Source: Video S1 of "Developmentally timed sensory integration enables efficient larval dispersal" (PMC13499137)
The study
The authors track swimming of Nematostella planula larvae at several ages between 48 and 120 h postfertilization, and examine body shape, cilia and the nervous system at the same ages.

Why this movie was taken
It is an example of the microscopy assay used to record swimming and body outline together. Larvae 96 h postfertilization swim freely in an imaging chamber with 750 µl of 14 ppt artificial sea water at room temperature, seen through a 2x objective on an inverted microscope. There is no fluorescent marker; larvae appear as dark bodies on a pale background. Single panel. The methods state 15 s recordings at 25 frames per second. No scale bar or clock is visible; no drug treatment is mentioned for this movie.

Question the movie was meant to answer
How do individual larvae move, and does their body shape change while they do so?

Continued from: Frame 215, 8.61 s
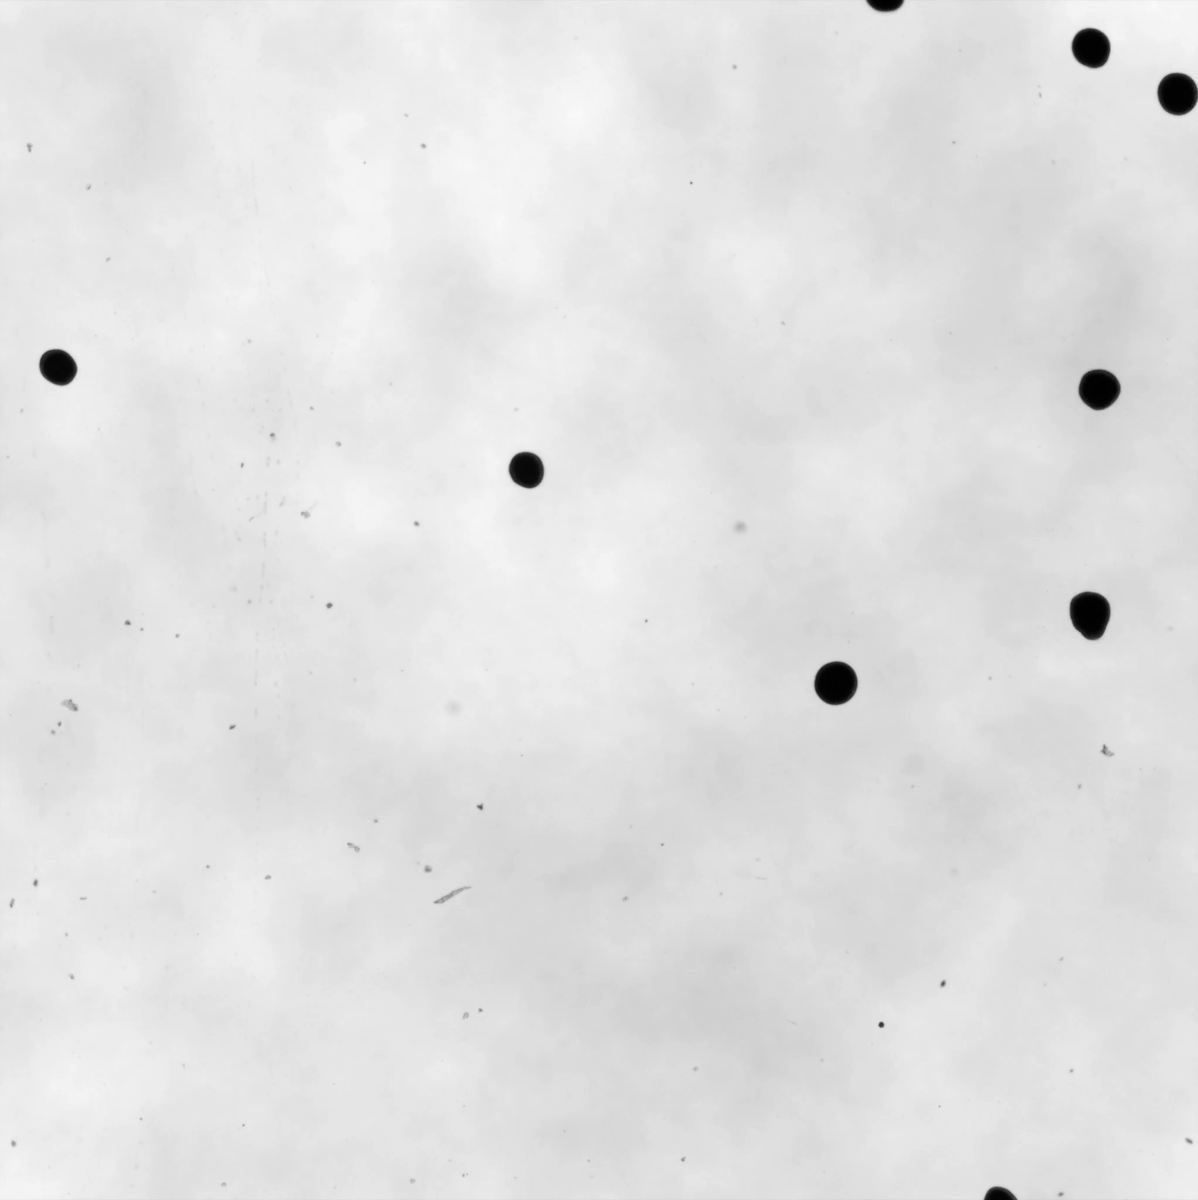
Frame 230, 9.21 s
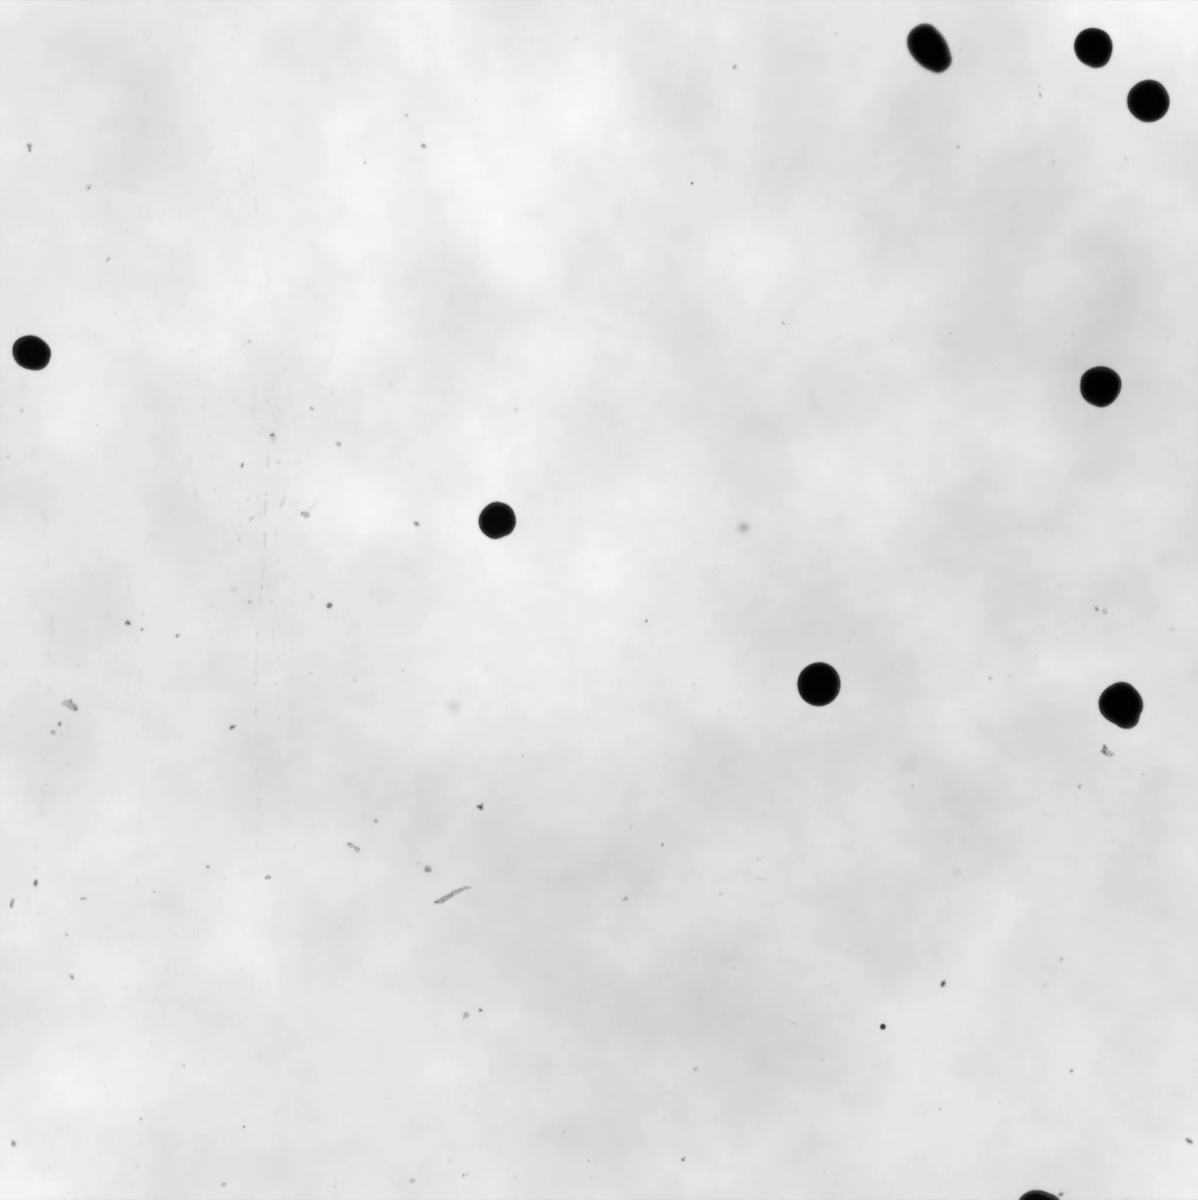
The elongated larva, which stayed partly in view at the edge, swims back in and is still about 1.4-1.5 times longer than wide. It moves along its long axis, speeding up to about 3 of its body lengths per second as its outline lengthens again. Slowing and turning left no lasting shortening, and tilting back into the plane would explain both changes, though a brief contraction while it was cut off cannot be excluded.

The fastest larva swings its heading through roughly 100 degrees in a smooth arc, dipping from about 3.6 to 2.5-3 body lengths per second before quickening again. It goes from faintly oval to nearly round, much as in its earlier turns. It does not stop here, and its rhythm would put the next near-stop at about 9.5-9.7 s.

The irregular larva holds about 3.2-3.5 body lengths per second on a gentle curve while its knob flattens into a blunt corner at the leading end. Steady thrust again favours axial rotation over contraction. Two compact larvae barely exceed particle drift, while others cruise at about 0.7-1.3, so body outline alone does not set speed. The lowest larva skims along the field edge with only a sliver of its body showing.

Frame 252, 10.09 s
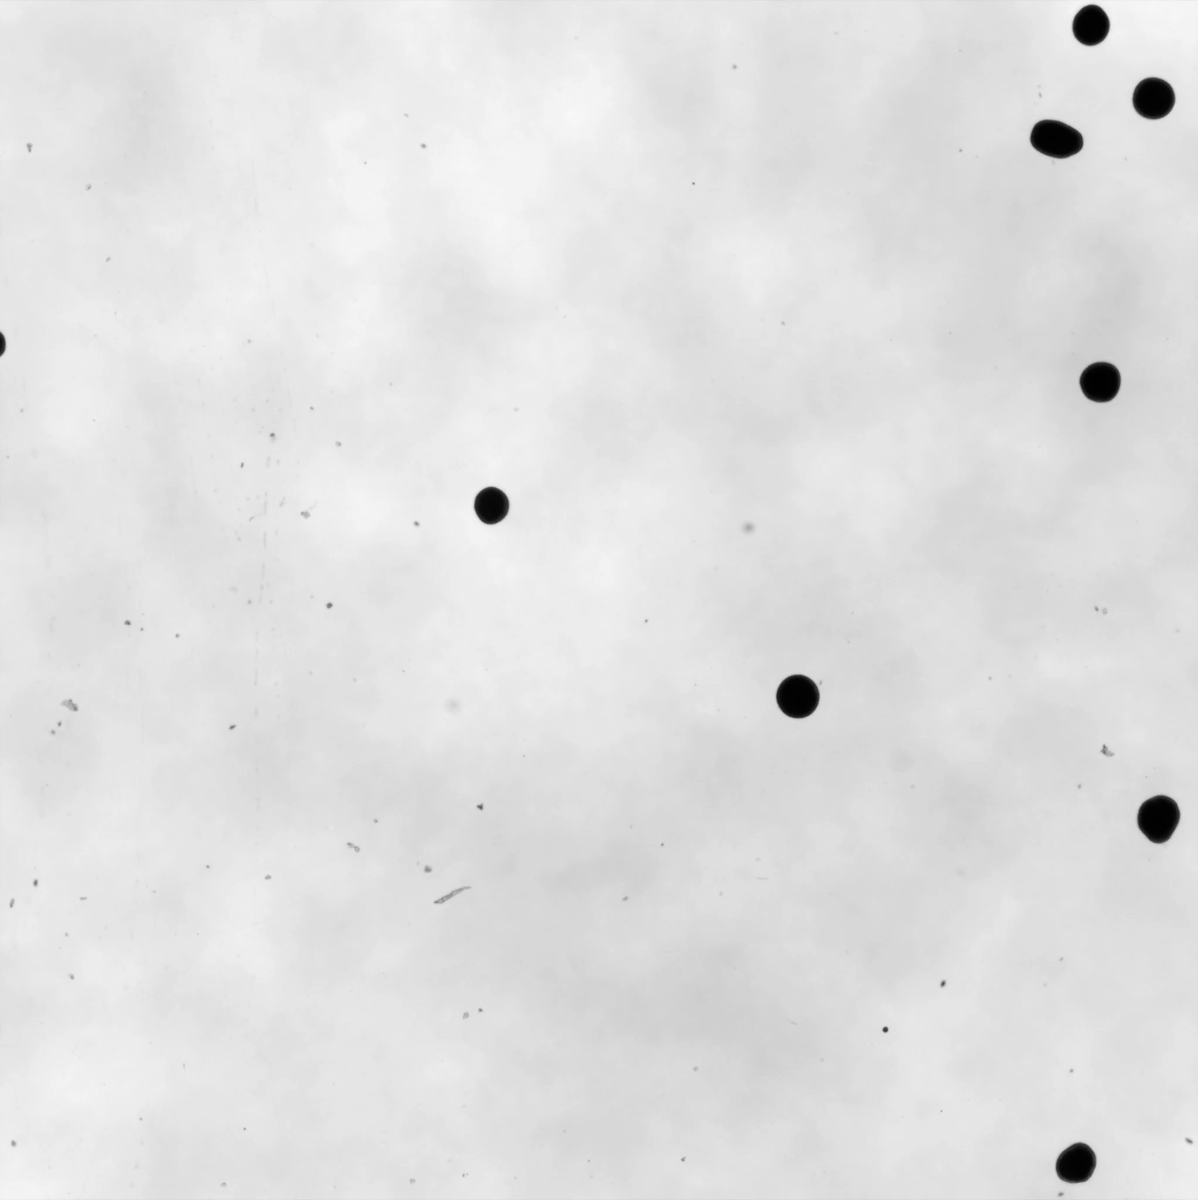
The fastest larva makes another reversal, which supports repeated loops of a helical swimming path. It slows from about 3 to 0.9 body lengths per second at about 9.6 s, within the predicted window, then curls back and reaches about 3.4, ending under half a body length from its start. It stays nearly round when slow and becomes only faintly oval when fast, so rhythmic ciliary slowing is still not excluded.

The elongated larva swims at 3-3.5 of its body lengths per second while its long axis swings some 40 degrees with its heading. It stays about 1.5 times longer than wide, so the turn needs no visible shortening and is probably steered by cilia.

Nearby, the uppermost larva, almost still until now, darts about half a body length at up to 1.2 body lengths per second and slows again, becoming slightly oval along its path. It may be tilting into side view, or elongating mildly. A nearly round larva beside it stops at about 9.6 s, then turns back toward the edge it came from. The irregular larva keeps about 3 as its leading knob softens into a taper, again consistent with axial rotation. The lowest larva swims fully back into view, faintly three-cornered, as the climber leaves.

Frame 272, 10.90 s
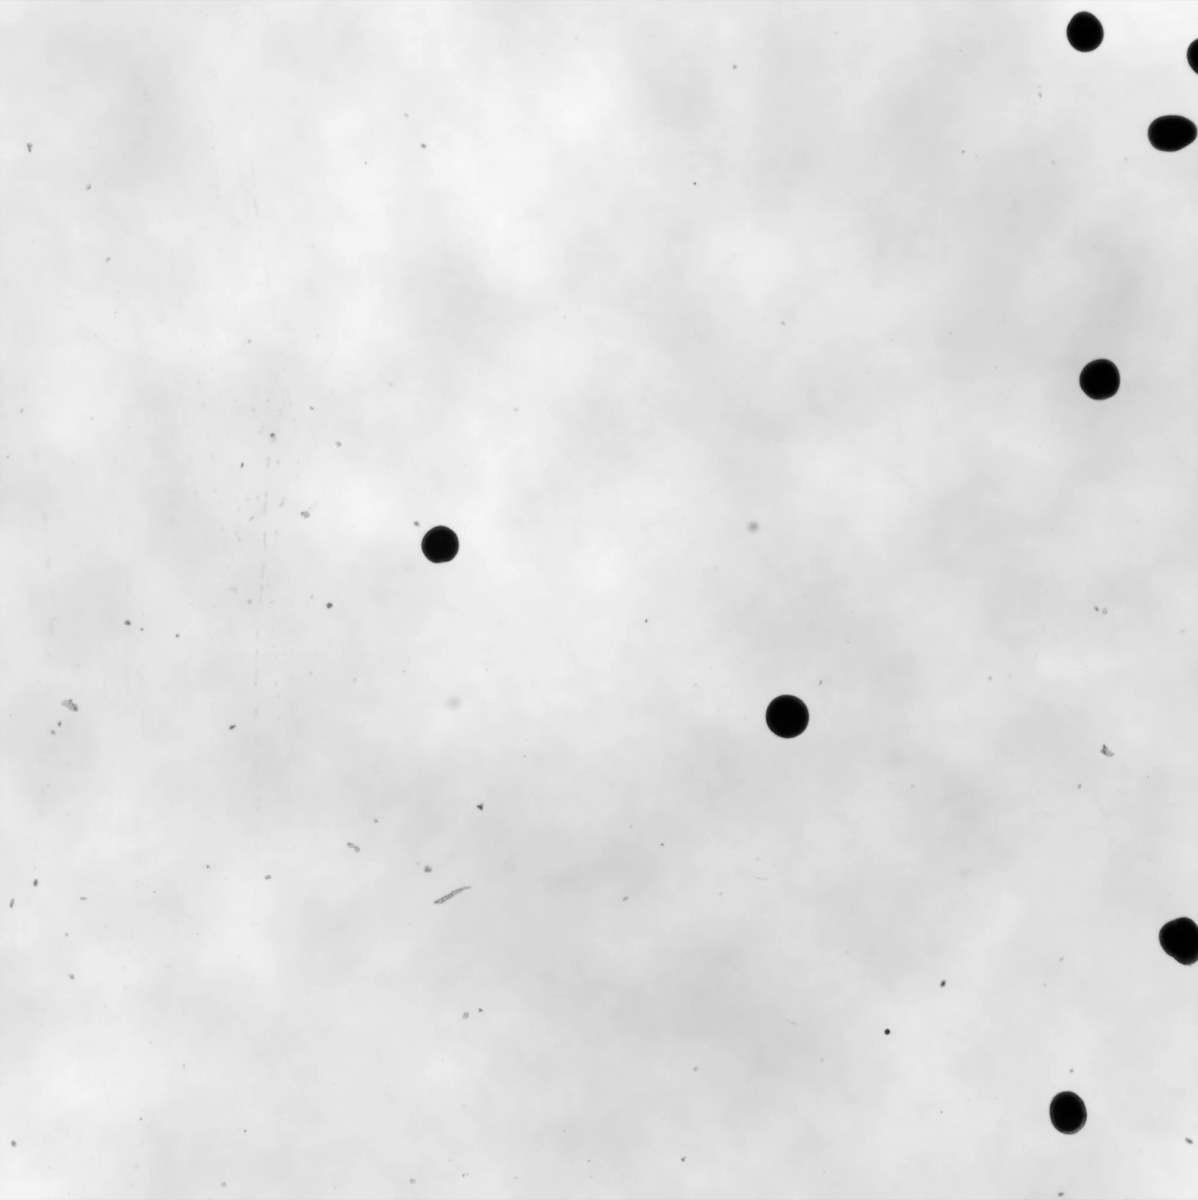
The fastest larva makes a smooth turn rather than a reversal, again without visible bending. Its heading swings through about 140 degrees as it slows from about 3.4 to 2.4 body lengths per second, recovers to about 3 and eases off again. It goes from faintly oval to nearly round. The rhythm puts its next near-stop at about 11.1-11.3 s.

The elongated larva swings its long axis some 20 degrees with its path while slowing from about 3.2 to 2.4 of its body lengths per second. Its outline shortens by about a tenth, from 1.5 to just under 1.4 times its width, before the field edge cuts it off. Length and speed falling together fit a body tilting out of the plane, though slight shortening is possible. The lowest larva, a compact oval, likewise turns its axis with its curving path at about 1.5, so ciliary steering probably serves both shapes.

The irregular larva holds 3.1-3.4 body lengths per second while its leading taper sharpens into a knob and the flanking shoulder changes. This again favours axial rotation, though contraction is not excluded. The round larva that had turned back speeds to nearly 2 before the edge cuts it off, while the uppermost larva slows to about 0.5.

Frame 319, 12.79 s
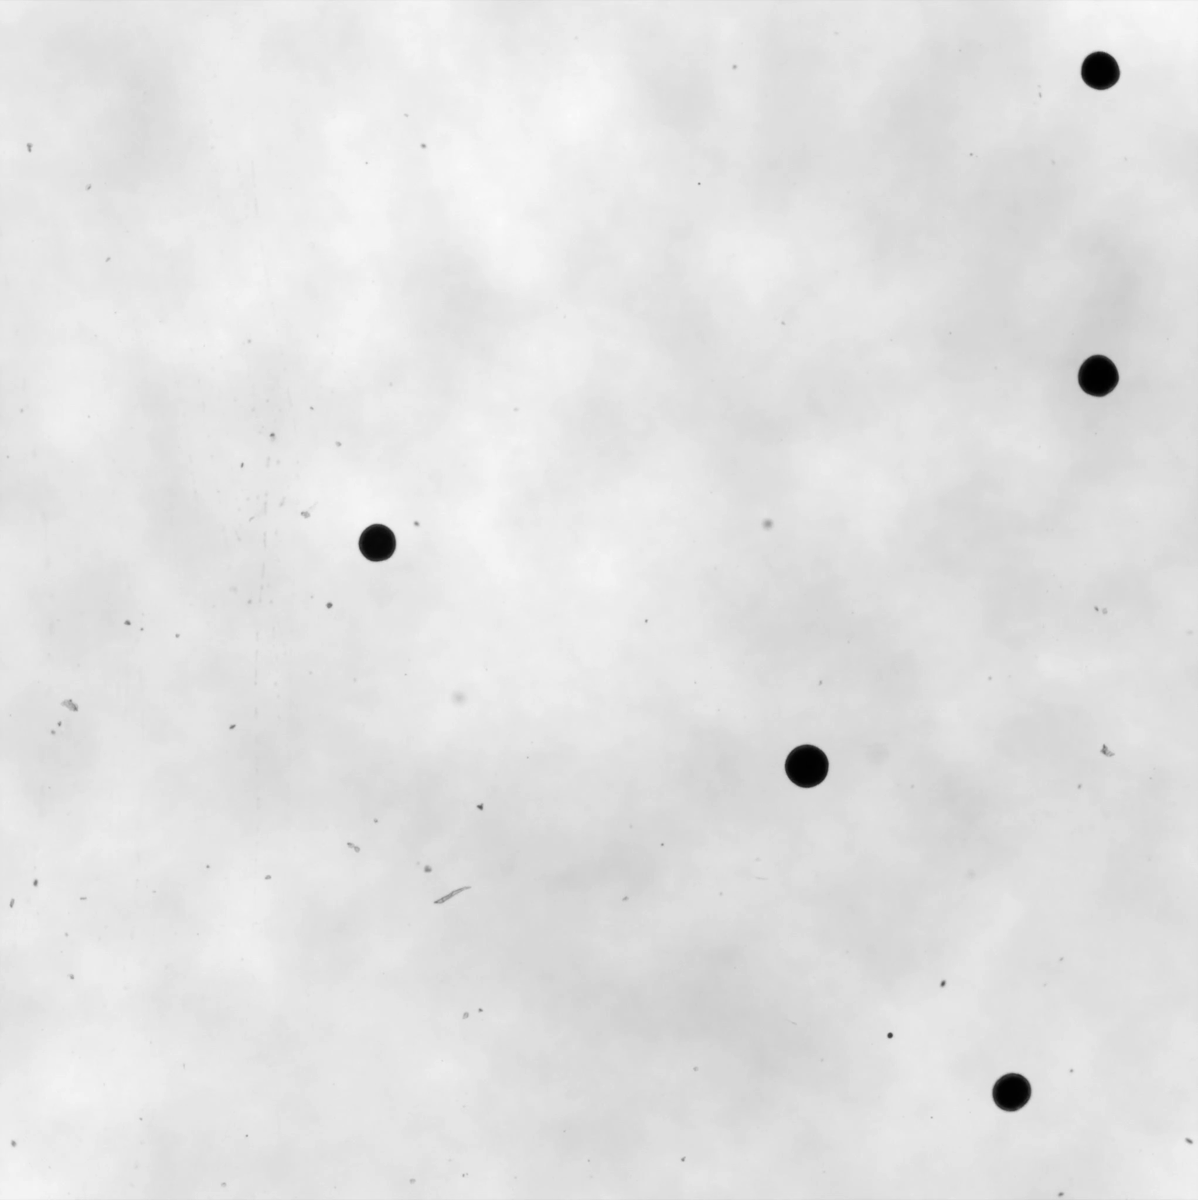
The fastest larva probably completes another turn of its helix. Near 11.2 s, within the predicted window, it slows to about 1.5 body lengths per second and turns sharply. It then reaches nearly 3.5 around a smooth arc and slows again to under 1 by the end. Its heading swings through a full loop, always the same way, covering almost five body lengths for under two net. It becomes faintly oval across its path when fast and rounder when slow, which suits a tilting axis, though rhythmic ciliary slowing is not excluded.

The lowest larva swings its long axis with its curving path, slows from about 1.5 to 0.4 body lengths per second and turns nearly back on itself. Its outline rounds at the turn and its faint corners have disappeared. The uppermost larva rounds and slows more mildly. Both could be turning end-on, but slight contraction with weaker beating would look similar.

A larger round larva still cruises at about 0.7, curving steadily with its outline unchanged. The slowest larva has almost stopped and now moves less than the drifting particles. The elongated and irregular larvae leave, so their shapes cannot be tested further.

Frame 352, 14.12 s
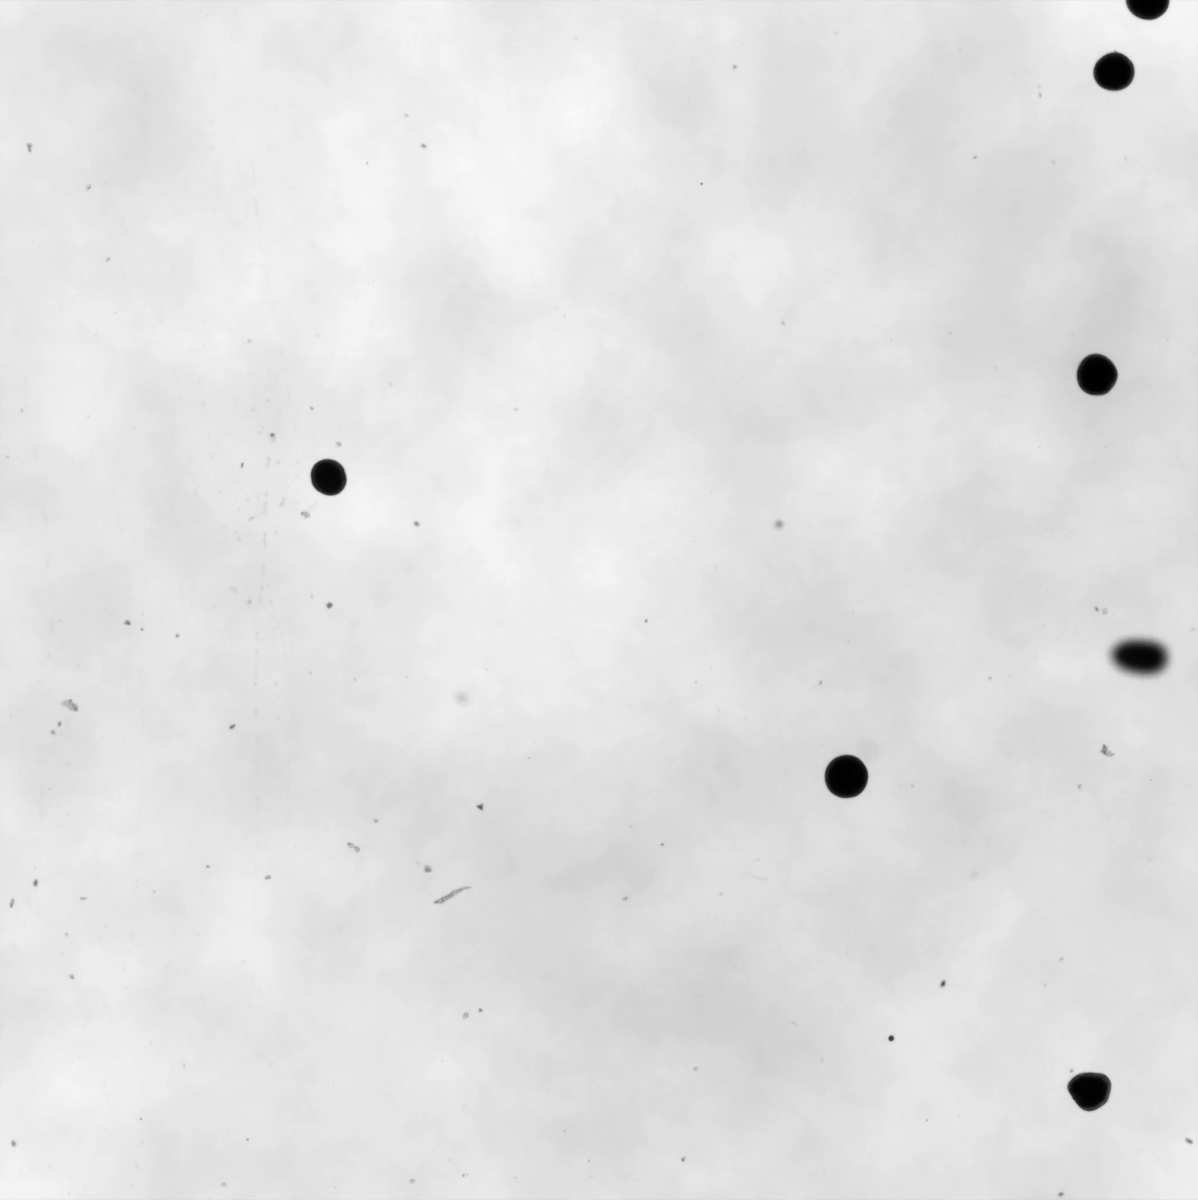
The lowest larva changes outline most clearly here, probably by tilting its three-cornered profile into view. It quickens from about 0.6 to 2 body lengths per second, and by about 13.2 s it is already moving faster while still nearly round. Blunt corners then appear, and it ends three-cornered. Weaker corners showed at similar places relative to its heading before it became smooth and round, so a fixed feature coming back into profile is more likely than a new contraction. The corners are now about twice as strong, so a contraction adding to them is not excluded. Its cilia keep thrust up either way.

The fastest larva nearly stops at about 12.9 s, some 1.7 s after its last slowing, then reaches about 3 body lengths per second and dips again around its loop. This fits its helical rhythm, though rhythmic ciliary slowing is not excluded.

An elongated larva enters at up to 3.8 body lengths per second along its long axis. Defocus suggests it swims at another depth and makes its length-to-width ratio uncertain. The larger round larva, the one that was indented at first, still cruises at about 0.7. It has now closed a circle about one body length in radius while staying round, as if swimming end-on, perhaps against a chamber surface.

